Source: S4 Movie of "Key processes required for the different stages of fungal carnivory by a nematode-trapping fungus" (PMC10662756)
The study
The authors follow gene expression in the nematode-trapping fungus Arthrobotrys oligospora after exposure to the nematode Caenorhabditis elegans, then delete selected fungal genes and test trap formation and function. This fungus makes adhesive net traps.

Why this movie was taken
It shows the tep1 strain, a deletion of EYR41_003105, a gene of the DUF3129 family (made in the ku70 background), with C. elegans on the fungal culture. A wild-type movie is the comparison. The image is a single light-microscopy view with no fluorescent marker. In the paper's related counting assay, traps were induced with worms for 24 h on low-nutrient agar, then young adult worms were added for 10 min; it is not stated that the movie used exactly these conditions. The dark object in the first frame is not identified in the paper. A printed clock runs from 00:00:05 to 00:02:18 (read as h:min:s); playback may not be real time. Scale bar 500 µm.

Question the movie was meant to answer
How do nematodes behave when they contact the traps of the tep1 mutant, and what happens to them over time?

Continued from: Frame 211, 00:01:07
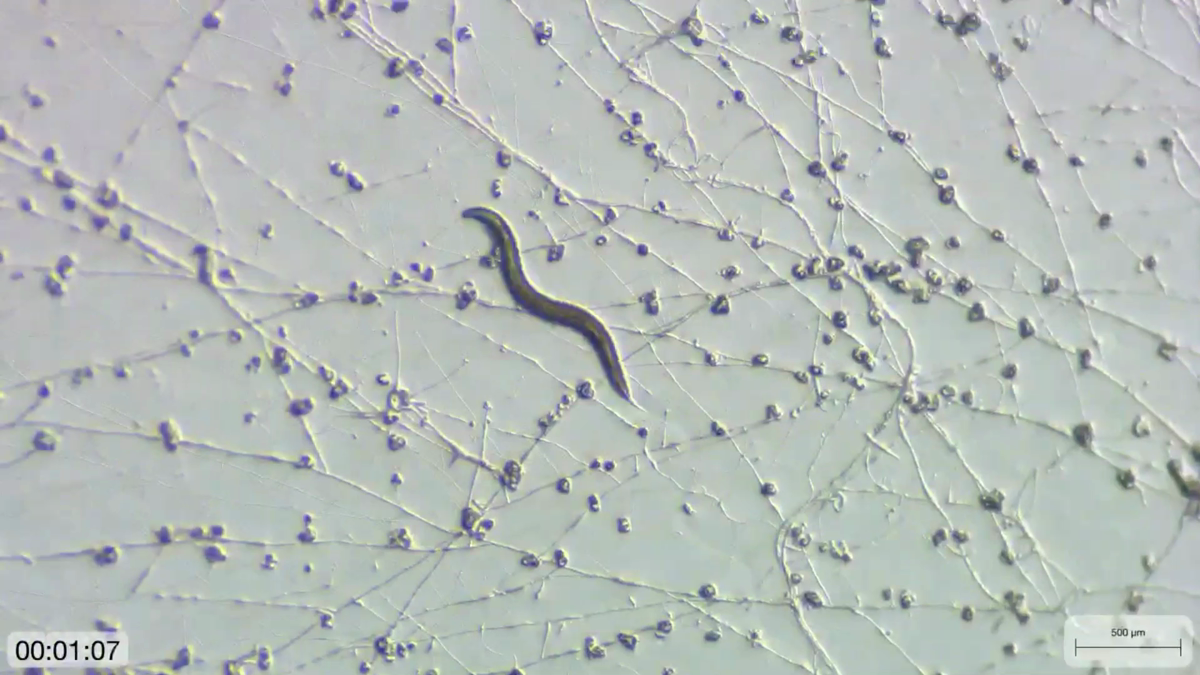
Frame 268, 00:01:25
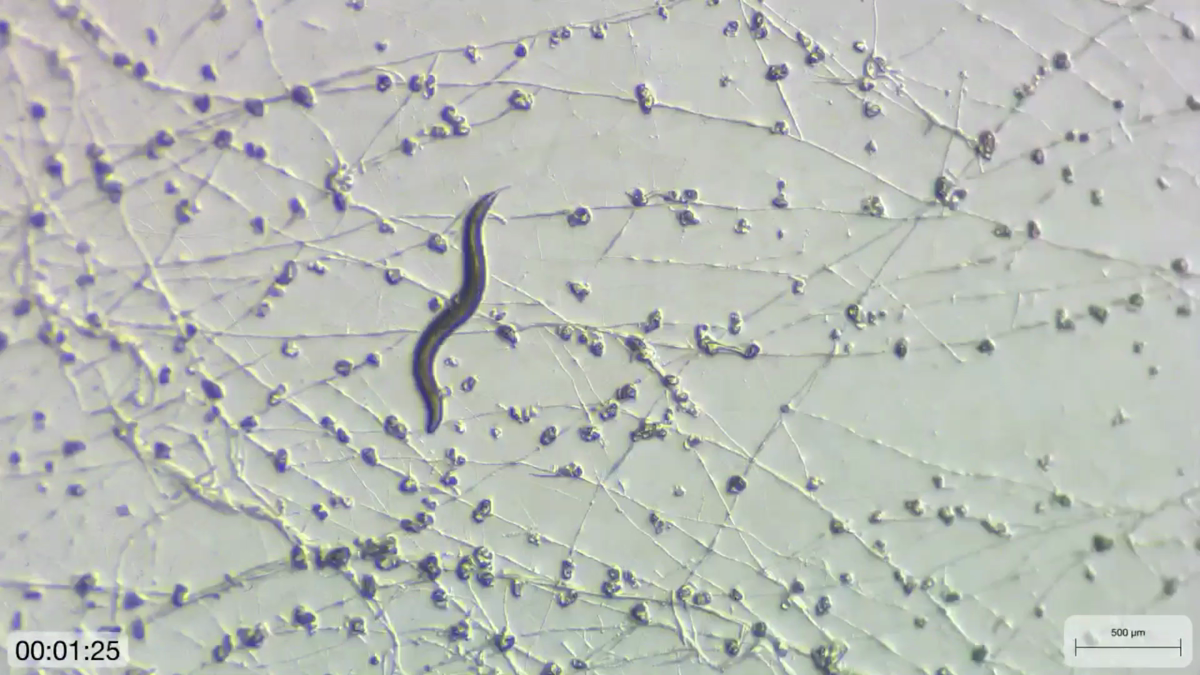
The adult turns once more and crawls off, showing no lasting attachment to the *tep1* net. It advances until 1:11, then backs up by about 0.4 mm at 1:12, with its body bends running in reverse. At 1:13 the tail and mid-body hold still for about one second while the front end swings sharply to a new heading. The tail is therefore near the same place at 1:10 and 1:13 because the worm went forward and came back, not because a trap held it. A small trap lies against the bend during the turn; by 1:16 it lies toward the tail and by 1:19 the worm has left it, and the trap keeps its place among the hyphae. What triggered this reversal and turn is not visible.

The head meets a thick hyphal strand carrying traps at 1:14, and the worm pauses there for about a second before crossing it. It regains about 0.25 to 0.3 mm per clock second, so body-wall muscle drive remains strong after some 80 clock seconds. Its head now approaches a denser trap zone, where several simultaneous contacts could test whether weak grips add up.

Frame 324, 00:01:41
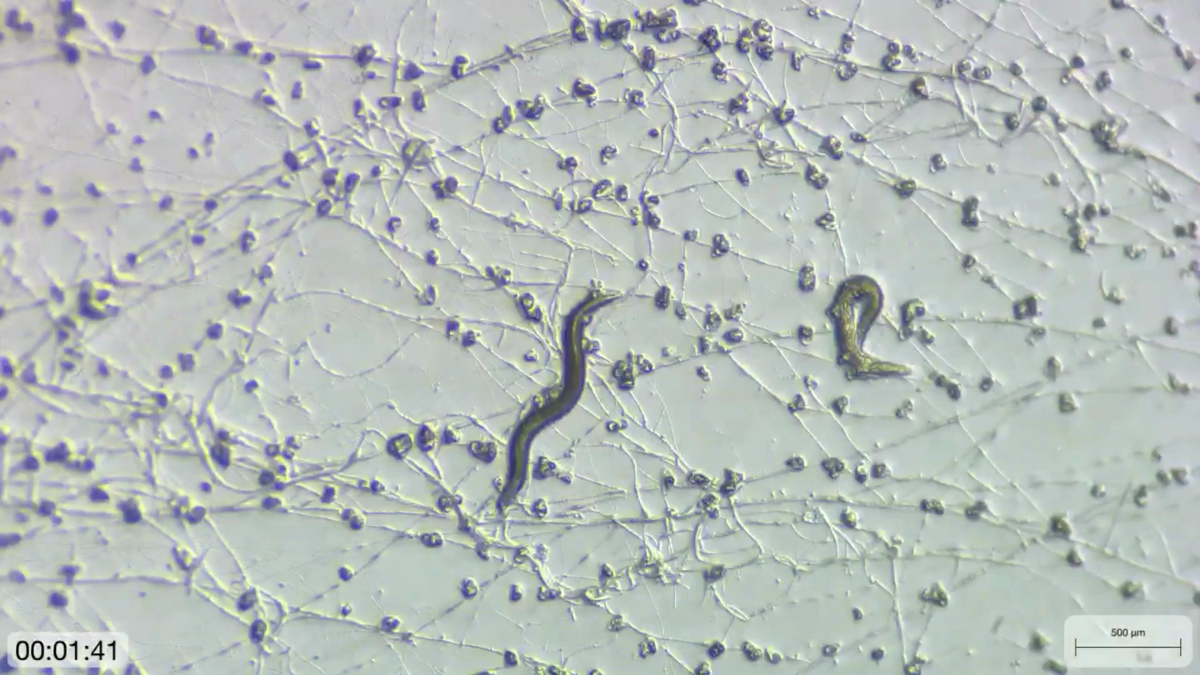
The adult crosses the dense trap band without being caught, though it slows. It runs through the band at about 0.3 mm per clock second until 1:32. From then its pace averages only about 0.15 mm, with brief near-stops at 1:35 and 1:37. Many weak grips could add drag, but fading arousal could look similar. Head and tail still advance together after each near-stop, so no anchor has formed.

Most traps stay put as it slides past, but one small trap does not. The head meets it at 1:32, and by 1:38 it sits about 50 to 70 µm further along the worm's direction of travel, against the flank. This is the first trap seen to move with the animal. It may be stuck to the cuticle or merely shoved aside, and the worm slides on past it by roughly 0.2 mm by 1:41, so any bond is not yet holding.

A second, curled worm now in view holds exactly the same pose among the hyphae from 1:30 to 1:41. Its pale, grainy body and uneven outline, with traps at its edge, suggest a dead, partly digested animal, probably caught during induction. If so, *tep1* traps can hold and consume prey given longer contact, so adhesion would be reduced, not abolished. It might also have died otherwise and been colonised afterwards.

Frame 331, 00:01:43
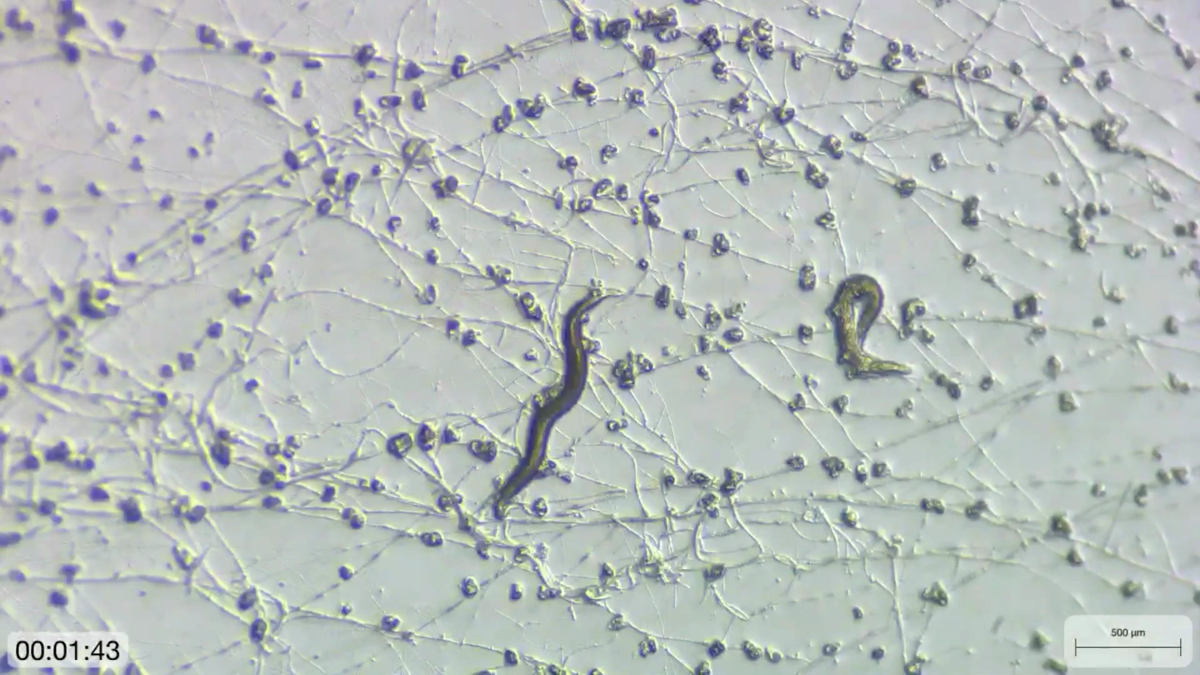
The adult has almost stopped among the *tep1* traps, its clearest pause for some time. Its head tip shifts by only a few tens of micrometres and its body slides forward past the flank traps by about 50 µm, while the front third straightens and moves sideways until its flank presses on or over a neighbouring trap cluster. Most of this happens by 1:42; afterwards the posture is nearly fixed. Muscles near the head still bend the body, but no full wave travels backward to drive it forward.

Traps now lie against the front, middle and rear flanks, so several weak grips could together be resisting the worm. The small trap shifted earlier still touches the rear flank, about 50 µm from its original place. However, the worm does not thrash, and no hypha is visibly pulled taut, as would be expected if it were straining against a firm bond. A pause before reversing or turning, or fading arousal, fits equally well, and earlier pauses of about a second ended freely. If the worm leaves with these traps in place, adhesion again looks weak.

The curled worm remains motionless.

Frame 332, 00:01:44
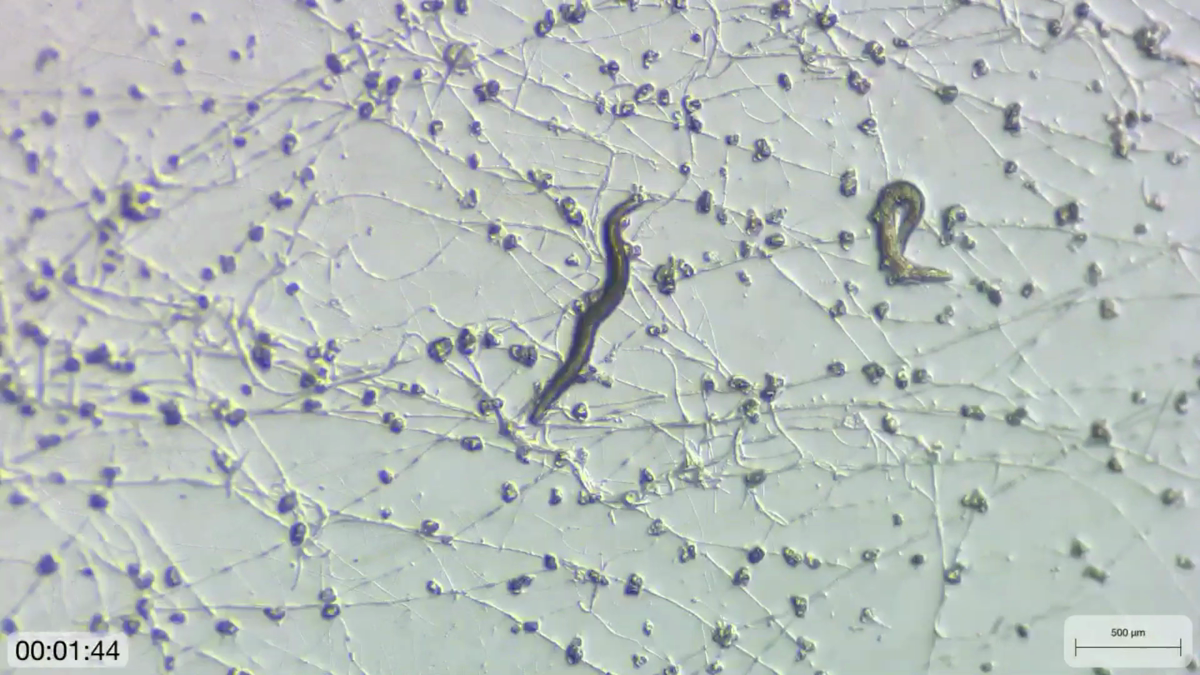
The adult remains almost stationary among the *tep1* traps, so its stall continues without becoming a clear capture. Once the shift of the whole field is allowed for, the worm keeps nearly the same bends. Its head and tail may have crept forward by a few tens of micrometres, too little to count as renewed crawling. The same traps still lie against its front, middle and rear flanks, and its head tip rests at a hyphal strand.

The body-wall muscles are producing no obvious travelling wave, so little force is testing these contacts. Stillness alone therefore cannot separate a grip shared among several traps from a behavioural pause. There is still no thrashing or visibly tight hypha to suggest a worm pulling against a strong bond, and about one clock second is too short to suggest paralysis. The deciding evidence will be whether these traps hold when the worm next bends or reverses.

The curled worm keeps its pose, which still fits a dead animal.

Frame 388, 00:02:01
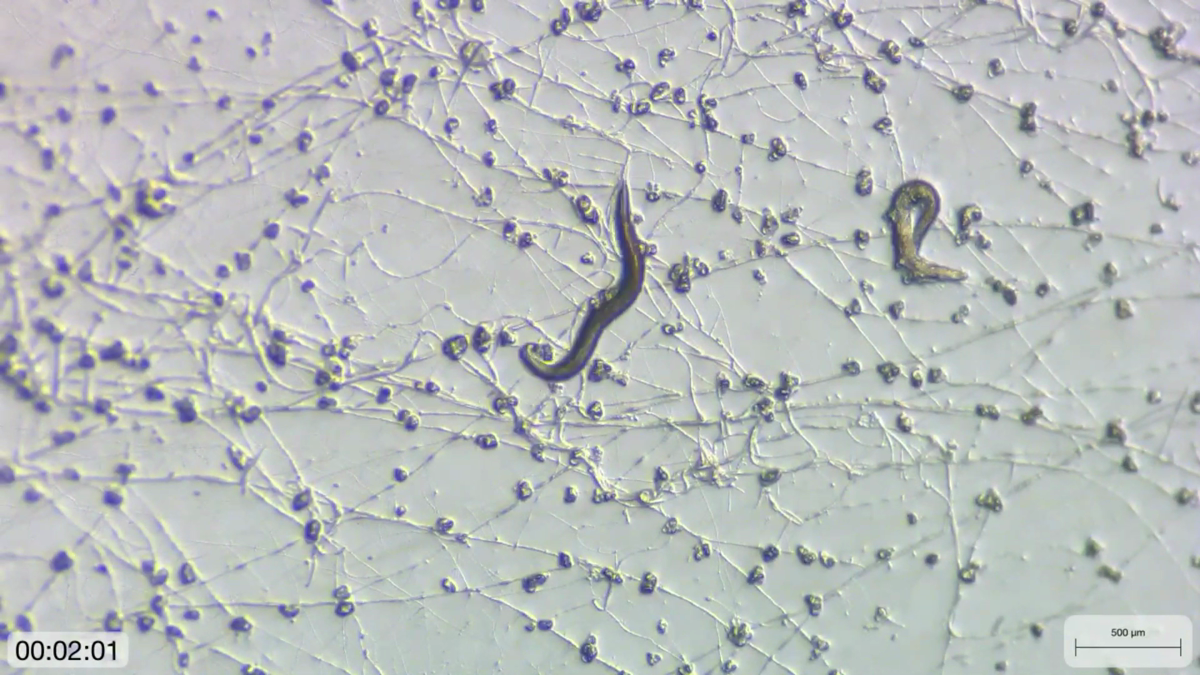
The adult now looks partly held by the *tep1* traps. Between 1:44 and 1:49 its hooked tail straightens and the tip swings by about 0.13 mm onto a new line, but the mid-body hardly slides: the same point on its flank stays within about 40 µm of the same trap. From 1:49 to 2:01 that stretch remains fixed relative to the nets. The front third keeps swinging, first away from the nearby trap cluster and then curling around it, while the rear third arches and straightens every few seconds. Body-wall muscles at both ends are therefore active and the animal is not paralysed, but their bends no longer carry it forward.

Earlier pauses lasted about a second; this one has lasted over 15, so several weak bonds may together be anchoring the middle. That would suggest *tep1* traps have reduced rather than absent adhesion. The small trap on the rear flank stays about 40 µm from where it stood before the worm came, and keeps touching the flank although the body has since moved off that original spot, which favours sticking over simple pushing. The other flank traps are undisplaced and the head movements are gentle, so a behavioural pause with head searching is still possible. The curled worm remains motionless.

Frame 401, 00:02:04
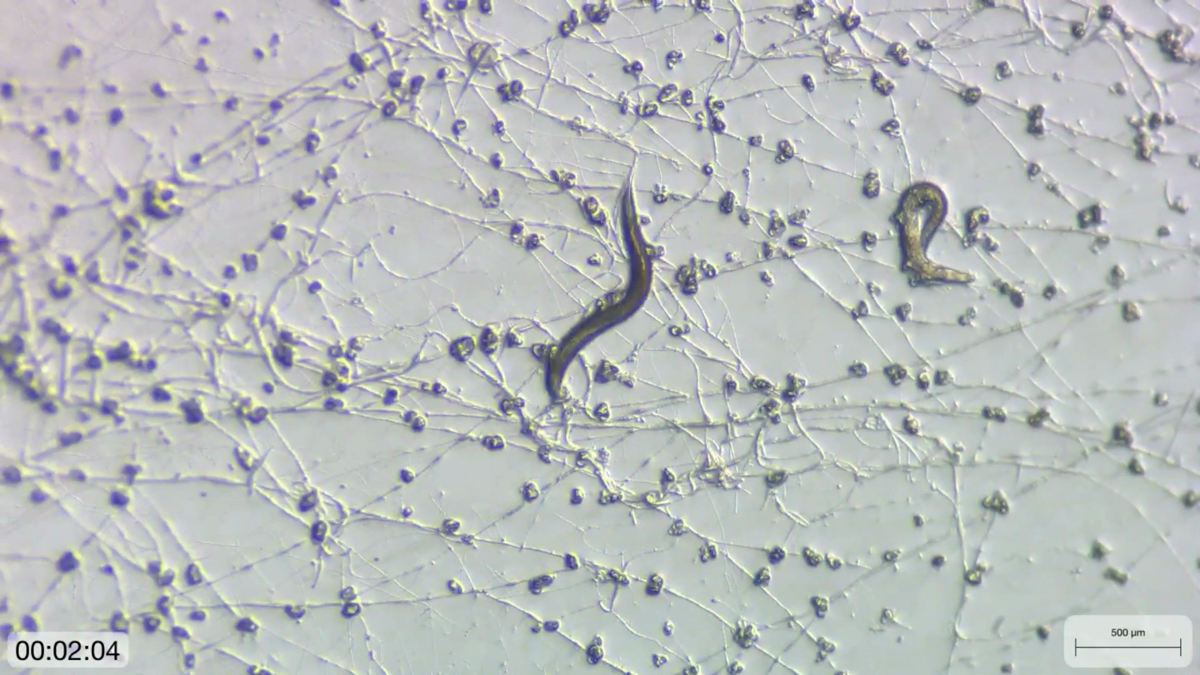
The adult remains partly held, but its front end is still free and strong enough to change the bend of the body. By 2:02 to 2:03 the head uncurls from around the trap cluster and swings across to point toward the nearby hyphal strand, leaving the cluster against its flank. That cluster therefore did not hold the head tip. The movement then nearly stops, with only small changes in bend until 2:04.

Relative to the nets, the mid-body stays within a few tens of micrometres, with the same small traps at both flanks, as it has for about 20 clock seconds. The rear still flexes slightly around these contacts, and front-half muscles contract without launching a wave that carries the body on. This strengthens the reading of weak *tep1* grips adding up along the mid-body, as does the contrast with a freely swinging head. The small displaced trap still rests against the rear flank, but the others do not shift, so head searching by a pausing worm remains possible. The curled worm keeps its pose.

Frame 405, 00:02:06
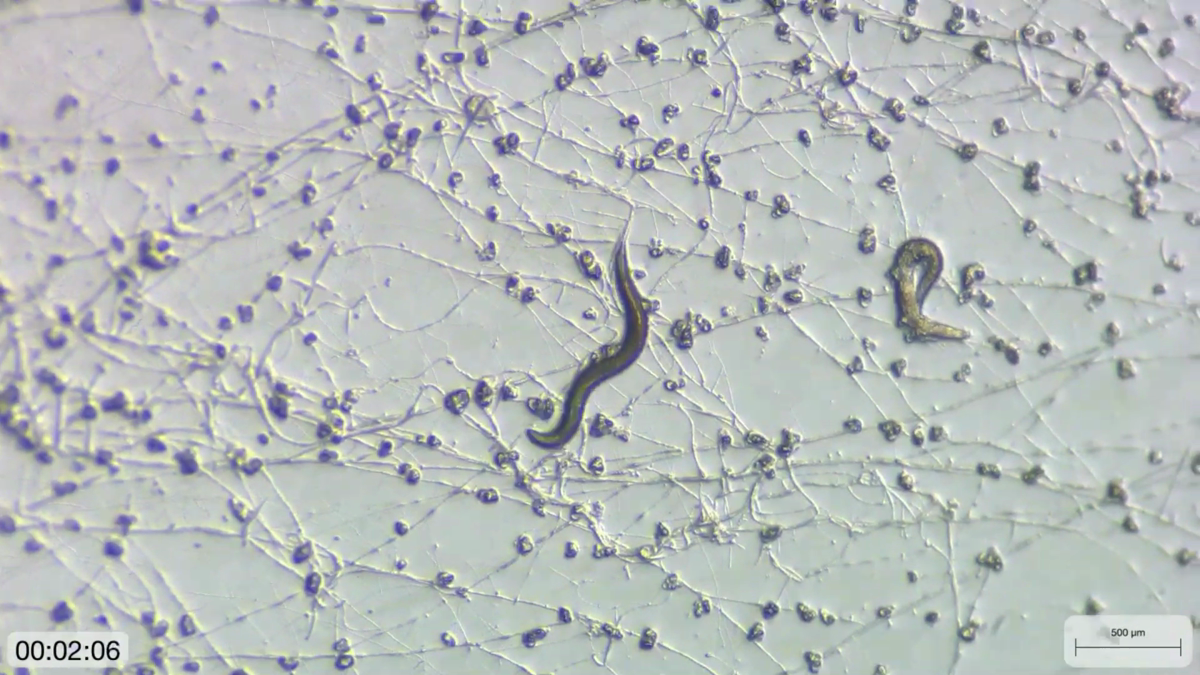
The adult stays in place at the rear and mid-body while its front end searches again. It holds its pose until late in 2:05. By 2:06 the head has swung off the hyphal strand, through roughly 100 µm, and curls toward the far side of the cluster it had been lying against. Its front flank seems to ease away from that cluster, so this *tep1* trap again fails to fix the front of the body. Body-wall muscles there still contract strongly on one side, which argues against paralysis.

Relative to the nets, the mid-body keeps its position within a few tens of micrometres, with the same small traps at both flanks, now for over 20 clock seconds. The stop-and-swing pattern fits weak grips along the mid-body, but also a worm that has stopped crawling and is head searching. Apart from the small trap already carried about 40 µm, no trap or hypha moves, so the contacts are still not being pulled hard. The curled worm remains motionless.

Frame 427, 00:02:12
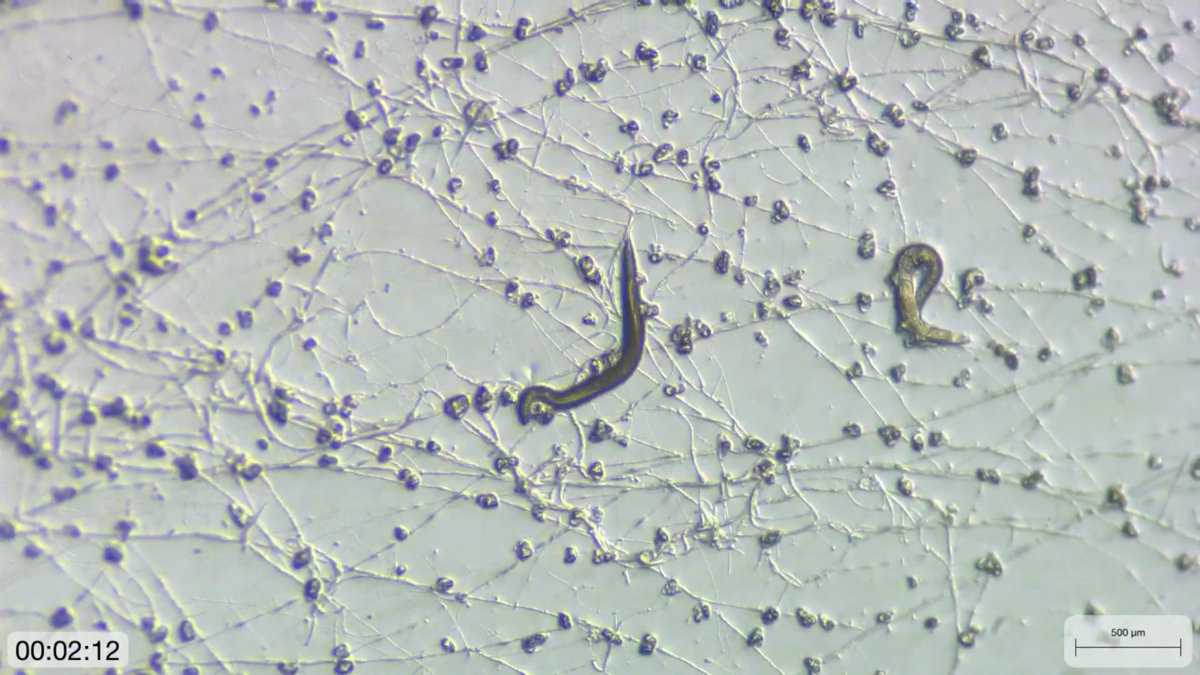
The adult bends its front half hard while its rear stays put, which strengthens the case that *tep1* traps partly hold it. Between 2:06 and 2:07 the head sweeps back by about 300 µm, folding the front third, and by 2:08 it has unfolded across the neighbouring trap cluster. It briefly straightens at 2:10, then by 2:12 the head curls around that cluster again. Another trap touched by the front bend is left behind by 2:09, so front contacts still release.

The mid-body bend also changes shape, but the flank stays against the same traps, so the rear half is the likeliest anchor, now for nearly 30 clock seconds. The small trap on the rear flank shifts slightly with the flank as it bends and has not returned to its original place, as expected if it sticks to the cuticle. These larger bends show strong front muscles and argue against paralysis. They still do not launch a wave that moves the worm on. The other flank traps do not move and the thrashing is not sustained, so a worm that has stopped to search remains possible. The curled worm stays motionless.

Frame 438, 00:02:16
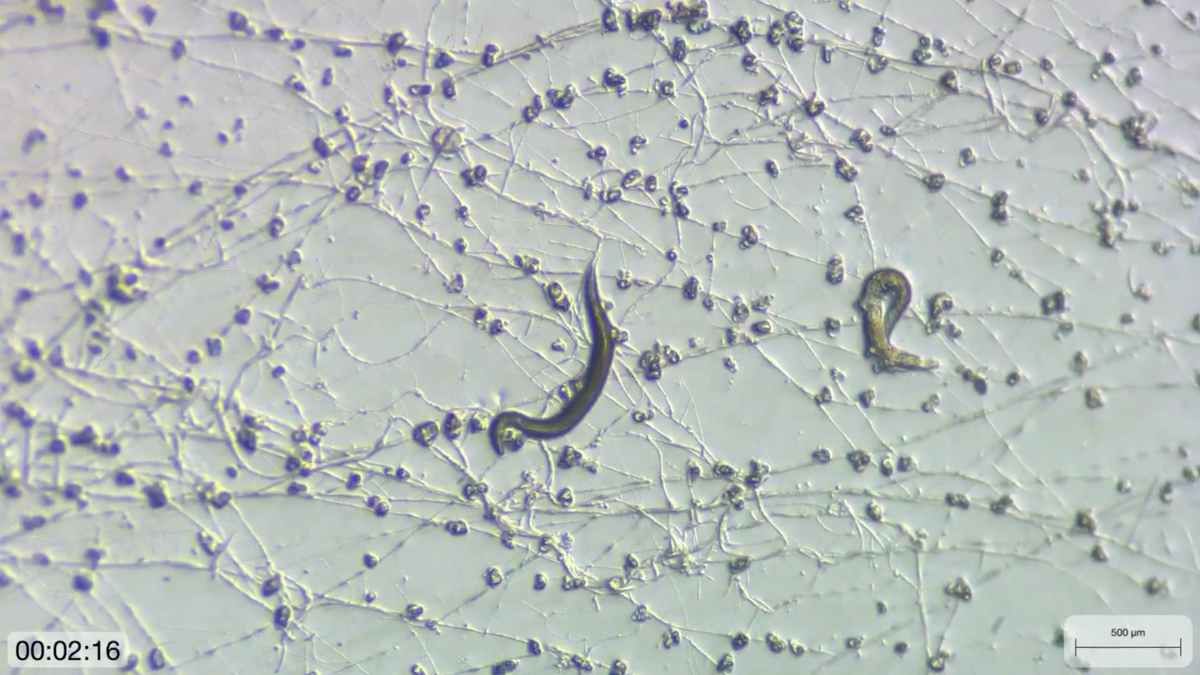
The adult still bends but goes nowhere, so the partial hold by *tep1* traps persists, for over 30 clock seconds now, without clear escape. Body-wall muscles in the rear half keep flexing: the part in front of the tail arches by 2:13, straightens by 2:14 and arches again by 2:16, shifting by only tens of micrometres. The tail tip barely moves relative to the nets, and the small displaced trap stays against the rear flank. The rear muscles work, as they have through the stall, but their bends do not produce progress.

Flexing around a lasting contact strengthens the case for adhesion there, probably several weak grips adding up. The head stays hooked around the same cluster, loosening its curl only slightly, so that contact may also be gripping, or the worm may just be probing. Its bends remain gentle and no other trap is dragged, so a behavioural pause is not excluded. The curled worm remains motionless.

